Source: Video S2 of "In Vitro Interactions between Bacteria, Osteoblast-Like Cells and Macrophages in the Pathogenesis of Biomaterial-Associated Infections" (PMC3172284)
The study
The authors let bacteria adhere to a poly(methylmethacrylate) (PMMA) implant material, add human U2OS osteoblast-like cells (an osteosarcoma line), and follow both under slow flow. They compare strains of three bacterial species, with and without macrophages.

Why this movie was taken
It shows one strain, the slime-producing Staphylococcus epidermidis ATCC 35983, with U2OS cells; the caption lists no macrophages. Bacteria were first deposited to about 1000 per square cm, then U2OS cells were added and left 1.5 h without flow, then medium (98% cell medium with serum, 2% bacterial broth) flowed at a shear rate of 0.14 1/s at 37°C. It is single-panel, label-free, greyscale phase contrast, so no colour marks either partner. The methods give one image every 30 min for 48 h. The movie opens with a title card; a clock in minutes is printed and ends at 2880 min. Its zero point is not stated. Scale bar 20 µm.

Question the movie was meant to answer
What happens to the bacteria and to the U2OS cells on the same surface over 48 h?

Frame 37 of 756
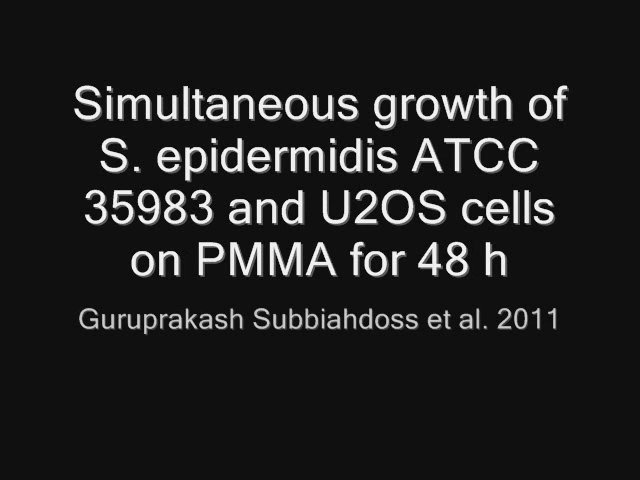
Two kinds of cell are about to compete for one implant surface, in what is often called the "race for the surface". Staphylococcus epidermidis, a skin commensal with cocci about 1 µm across, reaches the PMMA first, at a sparse 1000 or so per square cm. In other work, such staphylococci hold on through surface proteins and physicochemical forces, then divide into clusters. Slime producers like ATCC 35983 also embed themselves in a matrix, typically rich in the polysaccharide PIA, that resists flow and immune attack. The U2OS cells, tens of micrometres wide when spread, normally attach through integrins to serum proteins adsorbed on the plastic, build focal adhesions and pull themselves flat with actin, then migrate and divide roughly daily. Cocci can divide many times within one such cycle, so even a few could outnumber the human cells, drain nutrients, acidify the medium or release toxins such as phenol-soluble modulins. With no macrophages listed, phagocyte clearance should be absent, and the slow flow renews medium while carrying loose cells away.

The experiment asks whether U2OS cells can spread and persist as the bacteria grow. This frame is only the title card, naming both partners, PMMA and 48 h, so neither population's starting state can be judged yet.

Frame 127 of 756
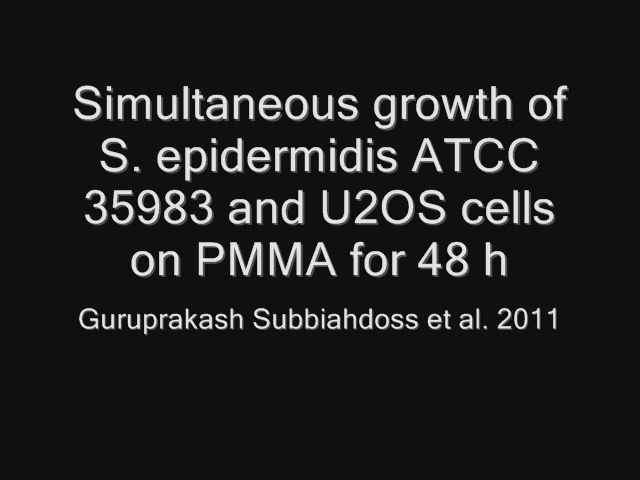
Neither the staphylococci nor the U2OS cells have come into view: the title card is still up, so no biological time has passed and nothing can yet be said about adhesion, spreading or growth.

The seeding density does set an expectation for the first cell images. At about 1000 bacteria per square cm, each coccus has on average 100,000 square µm of PMMA to itself, a patch roughly 300 µm on a side. A high-magnification field could therefore start with one bacterium or none, while U2OS cells, already given 1.5 h without flow, should probably be attached and partly spread. If bacteria appear only later, they could have grown from a founder in view, spread from colonies outside it, or been carried in by the flow. An apparently clean start would not mean a sterile surface.

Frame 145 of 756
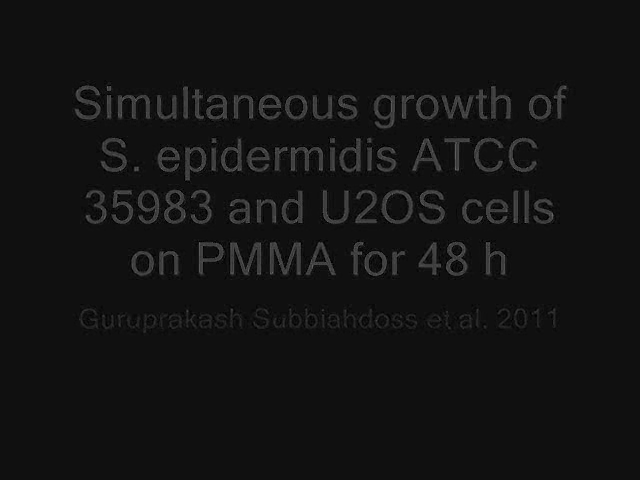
Neither the staphylococci nor the U2OS cells can be seen yet: the title card is only fading out, so no biology has been recorded and the starting state of both populations is still unknown.

The flow conditions do affect how later changes should be read. At 0.14 1/s in a watery medium, the shear stress on the surface is only about 0.1 mPa, thousands of times below what blood flow typically puts on vessel walls. A spread U2OS cell held by focal adhesions should not be pulled off by that. If U2OS cells later round up or leave, the likelier causes are mitosis, which is brief and reversible, or failing adhesion from toxins, acid or starvation. With a new image every 30 min at best, a staphylococcus growing fast could divide once or more between views, so colonies may seem to jump in size.

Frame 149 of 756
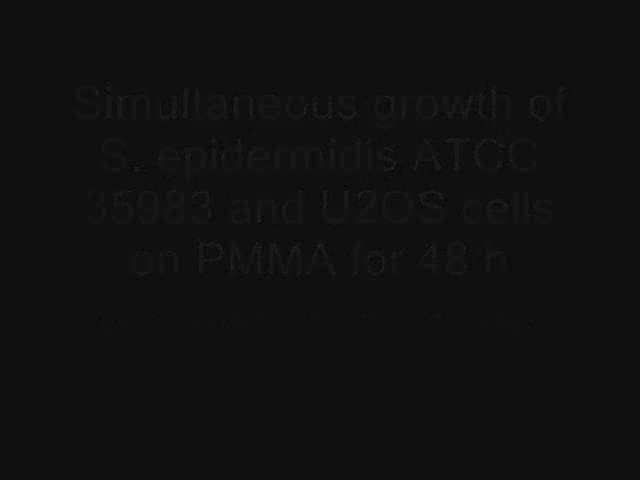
Neither the staphylococci nor the U2OS cells have appeared: the title card has faded almost to nothing, so the adhesion and growth of both populations are still unrecorded.

When the cells do appear, phase contrast should report their thickness and refractive index rather than any molecule. A well-spread U2OS cell is thin and should look flat and faint, while one that has rounded up, whether for mitosis or because its adhesions are failing, should become compact and ringed by a strong halo. Single cocci, about 1 µm across, may be hard to tell from debris or granules inside the U2OS cells, so repeated enlargement of a cluster in one place would be better evidence of bacterial growth than any single dot. Slime itself is mostly water and would probably be almost invisible without a stain.

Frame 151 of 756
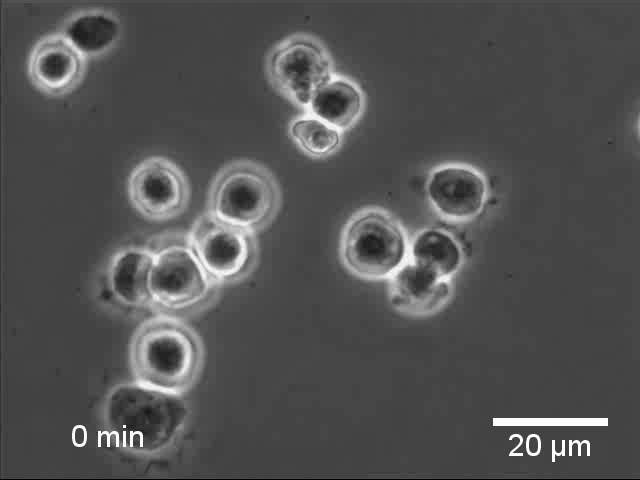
The U2OS cells have settled on the PMMA but have barely begun to spread at 0 min. About 16 are in view, singly and in small clumps, and most are still compact spheres roughly 10 to 12 µm across with strong halos. A few are darker with weaker halos, and the lowest one has a broad, ragged edge with short projections, so it is probably starting to flatten as integrins engage adsorbed protein and actin pushes the membrane out. This corrects my expectation that most would already be partly spread. The clumps may be cells that settled together or were incompletely separated.

No staphylococcal colony is visible. Dark specks about 1 µm wide lie beside several cells and on bare plastic, but they could be cocci, debris or membrane protrusions. This field covers about 9,000 square µm, so the stated seeding predicts only about 0.1 bacterium here. The human cells therefore start with a large numerical lead, unless many specks prove to be cocci by multiplying.

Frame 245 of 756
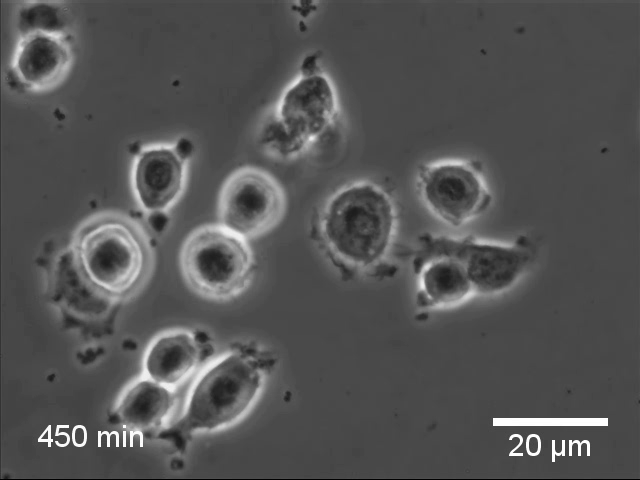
Several U2OS cells are now engaging the PMMA, though spreading is slow and uneven after 450 min. The lowest cell, the neighbours in the right-hand group and a cell at the left have flattened behind ragged margins, probably actin-driven protrusions anchoring through new adhesions. The lowest cell also lengthens, draws in and lengthens again.

One cell has divided: the sphere above it grew larger and rounder to 210 min, was replaced by two smaller cells by 240 min, and both are now beginning to flatten. Other spheres remain rounded, one resting against a spread cell, perhaps kept from the plastic. The upper clump has become shrunken and granular, possibly dying.

More dark specks and small clusters lie on bare plastic, plausibly staphylococci. Some appear too abruptly for growth in place, suggesting arrival by flow or cell debris, while a speck beside the dividing cell persists from 60 min and becomes at most a doublet. There is no clear bacterial takeover yet.

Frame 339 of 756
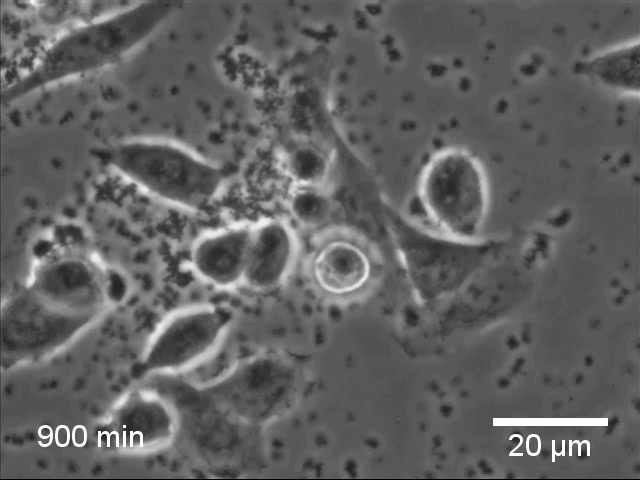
The staphylococci have moved from scattered colonization to rapid takeover of the plastic between the U2OS cells. They increase modestly to 720 min, roughly double by 780 min and reach three to four times the 720 min number by 900 min, forming grape-like clusters around the central cells with singles and small groups over most bare plastic. Division alone could set that pace, and the clusters make cocci the likely identity of many earlier specks. But several loose aggregates up to about 10 µm wide appear on open plastic at 840 min and have mostly moved or dispersed by 900 min, so flow probably also brings bacteria in and carries them off.

The U2OS cells are not yet failing. The lowest cell rounded by 540 min and was two by 660 min, so that rounding was mitosis, and its daughters then flattened. The central sphere likewise became a pair by 780 min. At the left, a sphere that had sat against a spread cell for about 14 h probably flattens into an oval body by 900 min, so long rounding does not by itself mean death. Neighbours have spread into thin sheets and spindles, as expected if adhesion and actin remain intact. The granular upper clump has broken up amid bacteria, supporting death, though its decline preceded the surge.

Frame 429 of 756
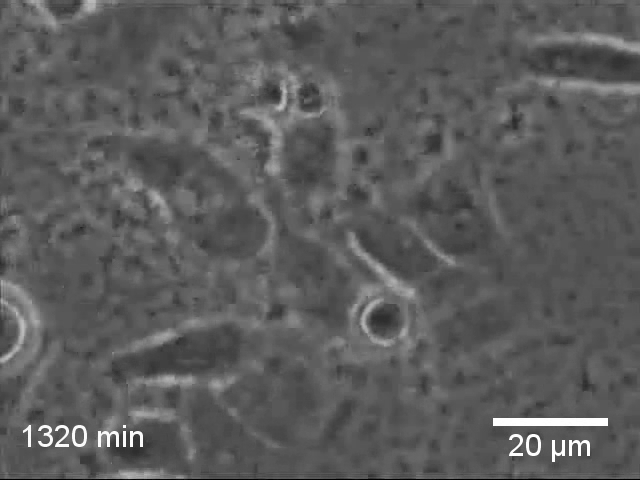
The staphylococci keep filling the plastic while the U2OS cells go on spreading and moving among them, so takeover of bare surface has not yet meant collapse of the human cells. Cocci visibly thicken between cells to 1020 min; after that a general haze, perhaps from bacteria in the medium or slight defocus, hides single cocci, so their later numbers cannot be read.

The oval cell on the right becomes angular by 1020 min, the lower spindle lengthens, and several neighbours thin to faint sheets by 1320 min, implying that adhesion and actin still work, though the haze exaggerates their faintness. The central pair appears as one body at 960 min, then elongates. The earlier division reading is therefore uncertain: daughters may have re-fused after failed cytokinesis, or two cells may simply overlap.

One haloed sphere shifts but stays round throughout these seven hours, as it apparently has since early in the record. That is too long for mitosis, so it is poorly attached, whether dead or alive; the left-hand sphere that flattened after about 14 h shows that late spreading is possible.

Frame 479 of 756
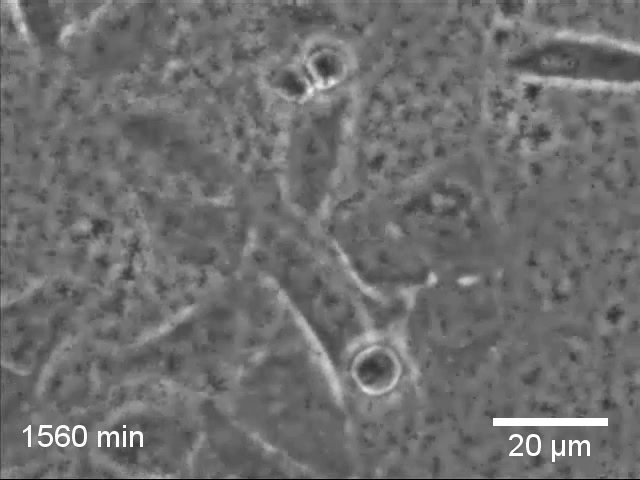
The U2OS cells are still actively remodelling on a surface now densely peppered with staphylococci. The rounded cell at the left margin becomes an elongated body by 1380 min and a thin, broad sheet by 1470 min, so it could still re-adhere and spread, perhaps after mitosis. The lower spindle likewise flattens, and a central cell draws out into a long, straight-edged band, probably shaped by actin tension between adhesions. The persistent sphere is displaced about 9 µm alongside that band, mostly after 1440 min. It is probably stuck to a moving neighbour and carried along, which fits a dead or poorly attached cell.

Clearer focus from 1470 min shows cocci as singles and small clusters over most open plastic, so the earlier haze was at least partly optical and the apparent jump is not all growth. The spread cells' sheets look less speckled, suggesting that they still hold territory. Granules have gathered in one right-hand cell: vacuoles from stress, or bacteria on or inside it, cannot be told apart here.

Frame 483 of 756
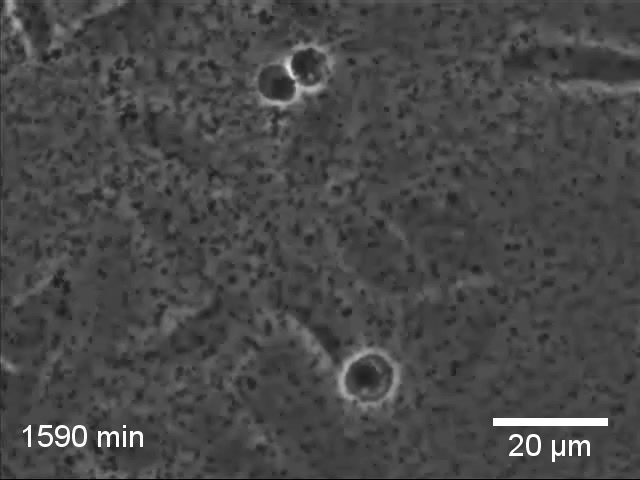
The staphylococci now appear across nearly the whole surface, including areas where spread U2OS sheets stood in the previous view, so those sheets may not hold bacteria-free territory as I suggested. Cocci show as discrete dots through the central band's former outline, and could lie on, under or in place of the cells. So wide a change between two views is unlikely to be growth alone. The image is darker and seems focused differently, which would reveal cocci that were already there.

The same shift could hide thin cell margins, so the U2OS cells' fading is not proof of detachment or lysis. The upper right spindle and part of the band's edge beside the lone sphere stay in place, but most other margins are lost, and real thinning or retraction is possible.

The upper pair of rounded cells shifts together by about 3 µm, still joined, and the left one looks rounder. The pair has been round and joined since about 960 min, ten hours, and appeared where the granular upper clump broke up. It is therefore more probably the clump's dying remnants than recent daughters.

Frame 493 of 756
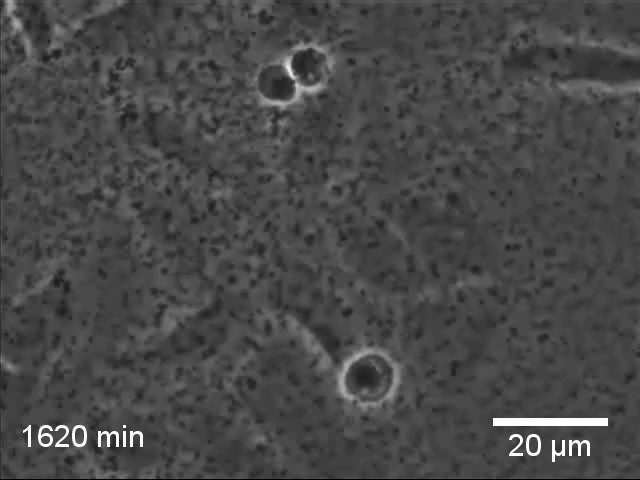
Neither the staphylococci nor the U2OS cells visibly change between 1590 and 1620 min. The joined round pair, the lone sphere, the upper right spindle and even individual cocci and small bacterial clusters keep the same positions and outlines.

Such stillness is not physiology. In half an hour, growing staphylococci should produce some new doublets, spread cells normally shift their margins, and loosely attached bacteria jitter even when dead. The same picture is simply held under an advancing clock, as every earlier one has been, so new biology is seen only about once an hour. Within that time a staphylococcus could divide more than once and a U2OS cell could pass through much of mitosis, so earlier jumps need not have been as abrupt as they looked. This interval therefore says nothing about bacterial growth rate or U2OS survival, and the unchanged faint margins are not independent confirmation that the cells have thinned, retracted or died.

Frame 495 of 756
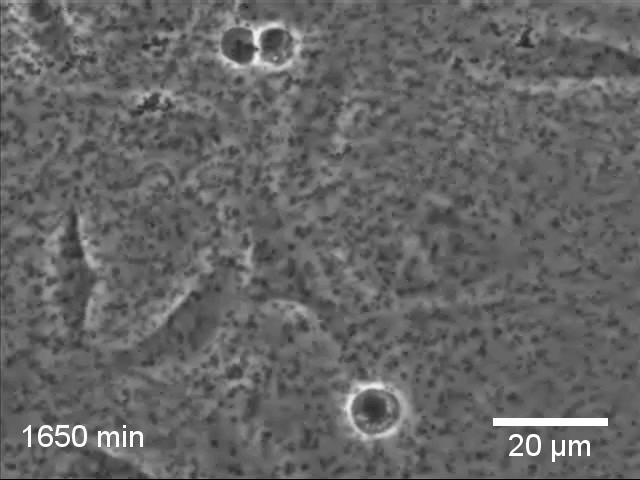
The U2OS cells are still present and some are changing shape among the dense staphylococci, so the loss of their margins I reported earlier was at least partly optical. A dark spindle about 20 µm long now stands out at the left, where only faint streaks lay. A tapered sheet and a curved margin beside the lone sphere are also clearer. Sharper contrast explains part of this, but the spindle's thick, haloed body could be a thin cell drawing in under actomyosin tension, or one that migrated in.

The joined pair moves about 8 µm and turns without re-spreading, while the lone sphere moves about 6 µm in another direction. Uniform field drift cannot explain both; flow or moving neighbours probably shift these weakly held cells. The pair's persistent roundness makes healthy daughters less likely.

Cocci remain dense, with compact clumps near the pair and the upper right spindle. These could have grown or gathered there. The tapered sheet looks less speckled, but whether it excludes cocci or hides them remains unclear.

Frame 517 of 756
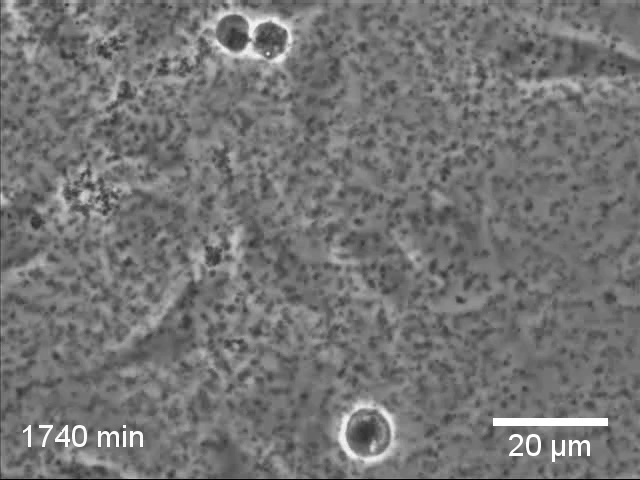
The U2OS cells are losing distinct outlines while the staphylococci gather into tighter clumps. All of this happens between 1680 and 1710 min. Images repeat on either side, as at 1590-1620 min, so the effective sampling here is about hourly.

The dark spindle at the left is gone; a granular, coccus-like cluster lies near its former tip. The cell could have migrated, since a new margin lies close by at the left edge, or flattened, or collapsed with bacteria on its remains. The curved margin beside the lone sphere also disappears, and cocci now dot the smooth area behind it. Retraction would expose plastic to colonization, but bacteria on the cell or a slight focus change would look similar.

Older clumps near the pair and upper right spindle are lost or displaced as new ones appear, which favours gathering and transport by flow or moving cells over growth alone. The upper right spindle persists. The pair and lone sphere shift 2 to 4 µm without re-spreading, and one member of the pair looks more granular, consistent with decline.

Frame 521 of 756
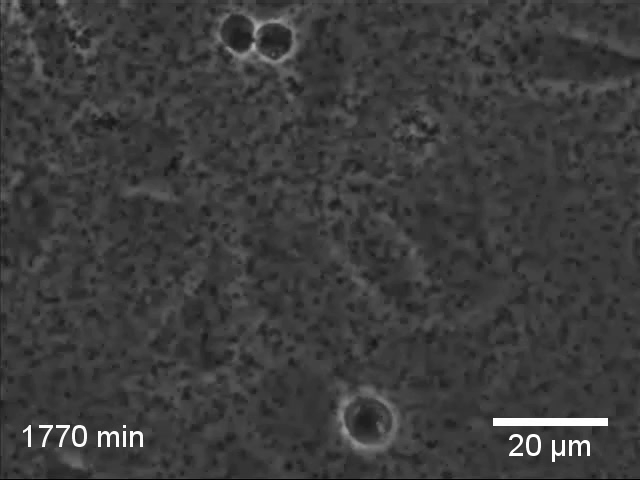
The staphylococci are still rearranging their aggregates over a carpet of cocci that otherwise persists. The granular cluster at the left and the compact clump beside the tapered sheet are both gone by 1770 min, while a looser cluster about 8 µm wide appears on the central right, where only scattered cocci lay. The hour at most between these views is too short to grow it there, so it was probably carried in by flow or a moving U2OS cell, or gathered on cell debris. Aggregates this mobile are not firmly anchored to PMMA, whatever slime binds their cocci together.

The tapered sheet's margin at lower left also disappears. That could be retraction or migration, but the image is darker and lower in contrast, so it does not establish loss of the cell. The upper right spindle keeps its place, implying lasting adhesion. The joined pair barely moves and the lone sphere shifts about 2 µm; neither re-spreads, which further supports failed attachment or death.

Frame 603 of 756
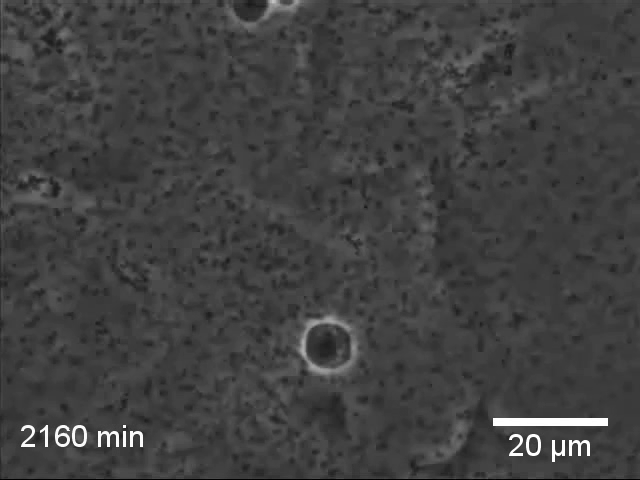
The U2OS cells seem to be losing or thinning their last well-defined body while some thin sheets may persist among the staphylococci. The upper right spindle, which I took as lastingly attached, holds its place to 1950 min, fades by 2010 min and leaves only a faint streak by 2160 min, with a coccal clump near its former tip. That clump's site also held bacteria at 1830 and 1890 min, so cell edges or debris probably trap cocci there. The spindle may have died, migrated or flattened. Flattening is plausible, because the area to its lower right now looks less speckled beside a beaded margin, and a curved edge at lower right recurs from 1830 min.

The staphylococci do not obviously thicken further. About a third fewer single cocci can be made out at 2160 min than at 1890 min, which softer focus may explain, though loss balancing growth or nutrient limitation is possible.

The lone sphere jumps about 10 µm by 1830 min while the spindle stays put, then moves only 2 to 3 µm between views, and the pair drifts mostly out of view after 1950 min. Neither re-spreads, as expected of dead or poorly anchored cells.

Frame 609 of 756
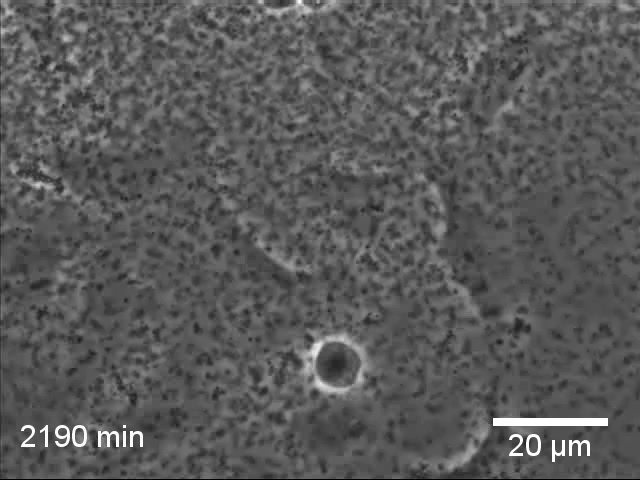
The U2OS cells still appear to hold ground as thin sheets among the staphylococci: at 2190 min a curved edge emerges at centre left, the beaded central margin sharpens and extends toward lower right, and the lower right edge becomes a clear arc. Smoother areas beside these edges are probably flattened cells, with coccus-packed plastic between them. So much edge within an hour owes more to sharper focus than to new spreading, but it weakens the idea that the sheets had mostly been lost.

Cocci now look dense across nearly the whole field, so the fewer cocci seen up to 2160 min were at least partly an effect of focus; growth and better visibility cannot be separated. The left clump persists, while another appears just beyond the extended margin, probably gathered there rather than grown.

The lone sphere moves about 4 µm away from the pair as the pair slips farther out of view, so uniform drift cannot explain both. The sphere, still round, may be riding on the sheet beneath it.

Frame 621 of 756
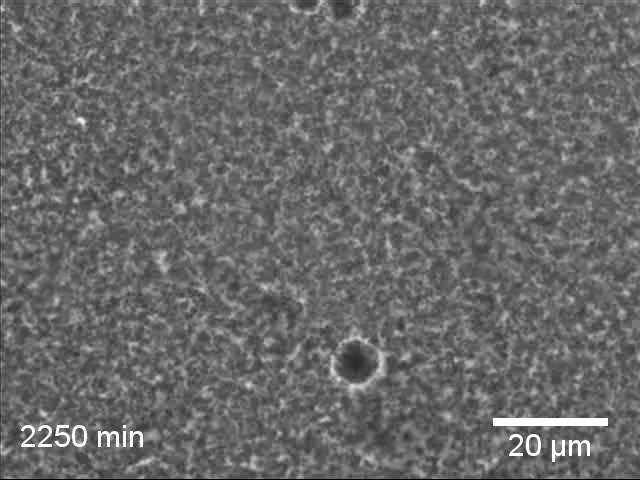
The staphylococci now appear as a nearly even carpet over the whole field, while the thin U2OS sheets can no longer be distinguished. The image from 2190 min repeats at 2220 min, so this change fell within an unsampled hour at most. The smoother territories and their curved edges vanish together, and the cocci change from dark dots to a fine bright grain. So uniform a reversal points strongly to a shift in focus. Some cocci may also have grown over the sheets or be suspended above them, but growth alone could hardly erase every margin this fast. The sheets may have retracted or died, but their disappearance does not show it.

The coccal clumps at the left and beyond the central margin are also lost, either dispersed or hidden.

The lone sphere and the pair, which slips back into view, both move about 3 to 6 µm the same way along the flow chamber surface, so field drift may contribute this time. All stay round, still without signs of renewed adhesion.

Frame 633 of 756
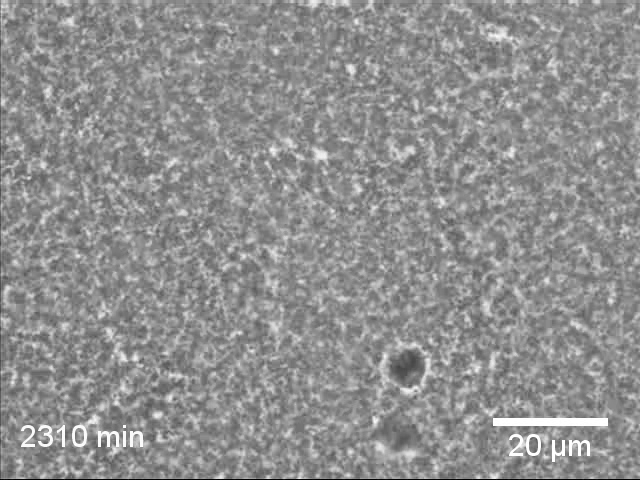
The staphylococci keep their carpet across the whole field between 2250 and 2310 min, and no U2OS sheet has reappeared within it. That is a second, differently exposed view without margins, so cell loss or bacterial overgrowth becomes somewhat more plausible, although the focus still hasn't returned to the plane that showed edges at 2190 min.

The lone U2OS sphere has probably moved about 9 µm sideways. It now looks slightly smaller, with a rougher rim and a grainier interior. Shrinkage of a dying cell or cocci sticking to its surface could explain this, as could a modest focus difference. It never flattens, so it has not gained a spread hold on the PMMA, and may now be resting on bacteria and slime.

A second, blurred dark body about 8 µm wide lies just below it. A vaguer shadow lay about 12 µm from the sphere on the same side at 2130 and 2190 min, so the two may have travelled together, carried by the bacterial layer, a hidden cell or drift of the field. The body could be a rounded cell at another height, the thick part of a cell beneath, a remnant, or one of the joined pair, which has left the upper edge. With sampling this sparse, identities are uncertain.

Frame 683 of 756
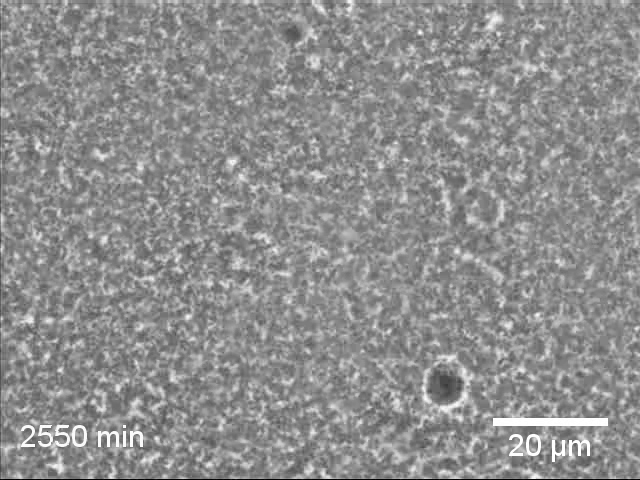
The staphylococci still hold the whole surface, and no spread U2OS sheet re-emerges by 2550 min. Their carpet looks somewhat coarser, with small bright aggregates, by 2490 min. That could be thickening or clumping within slime, but focus and contrast also changed. Images repeat at 2370-2460 and 2490-2550 min, so there are only two new views, now two hours apart, too few to measure growth.

The lone U2OS sphere shifts about 7 µm by 2370 min, then almost stops, perhaps caught in the bacterial layer. Its rim is smooth and round again by 2490 min, so the roughness I noted at 2310 min was not clear evidence of progressive shrinkage. It still never flattens.

The blurred body below it fades, so it was either displaced or out of focus. Two dark bodies, probably the joined pair, reappear at the upper edge at 2370 min, making it less likely that the blurred body was one of them. By 2490 min only a dark body about 4 µm wide is seen near there, possibly a cell remnant. The surviving outlines are consistent with dead or unanchored cells, but thin living cells could lie hidden beneath the bacteria.

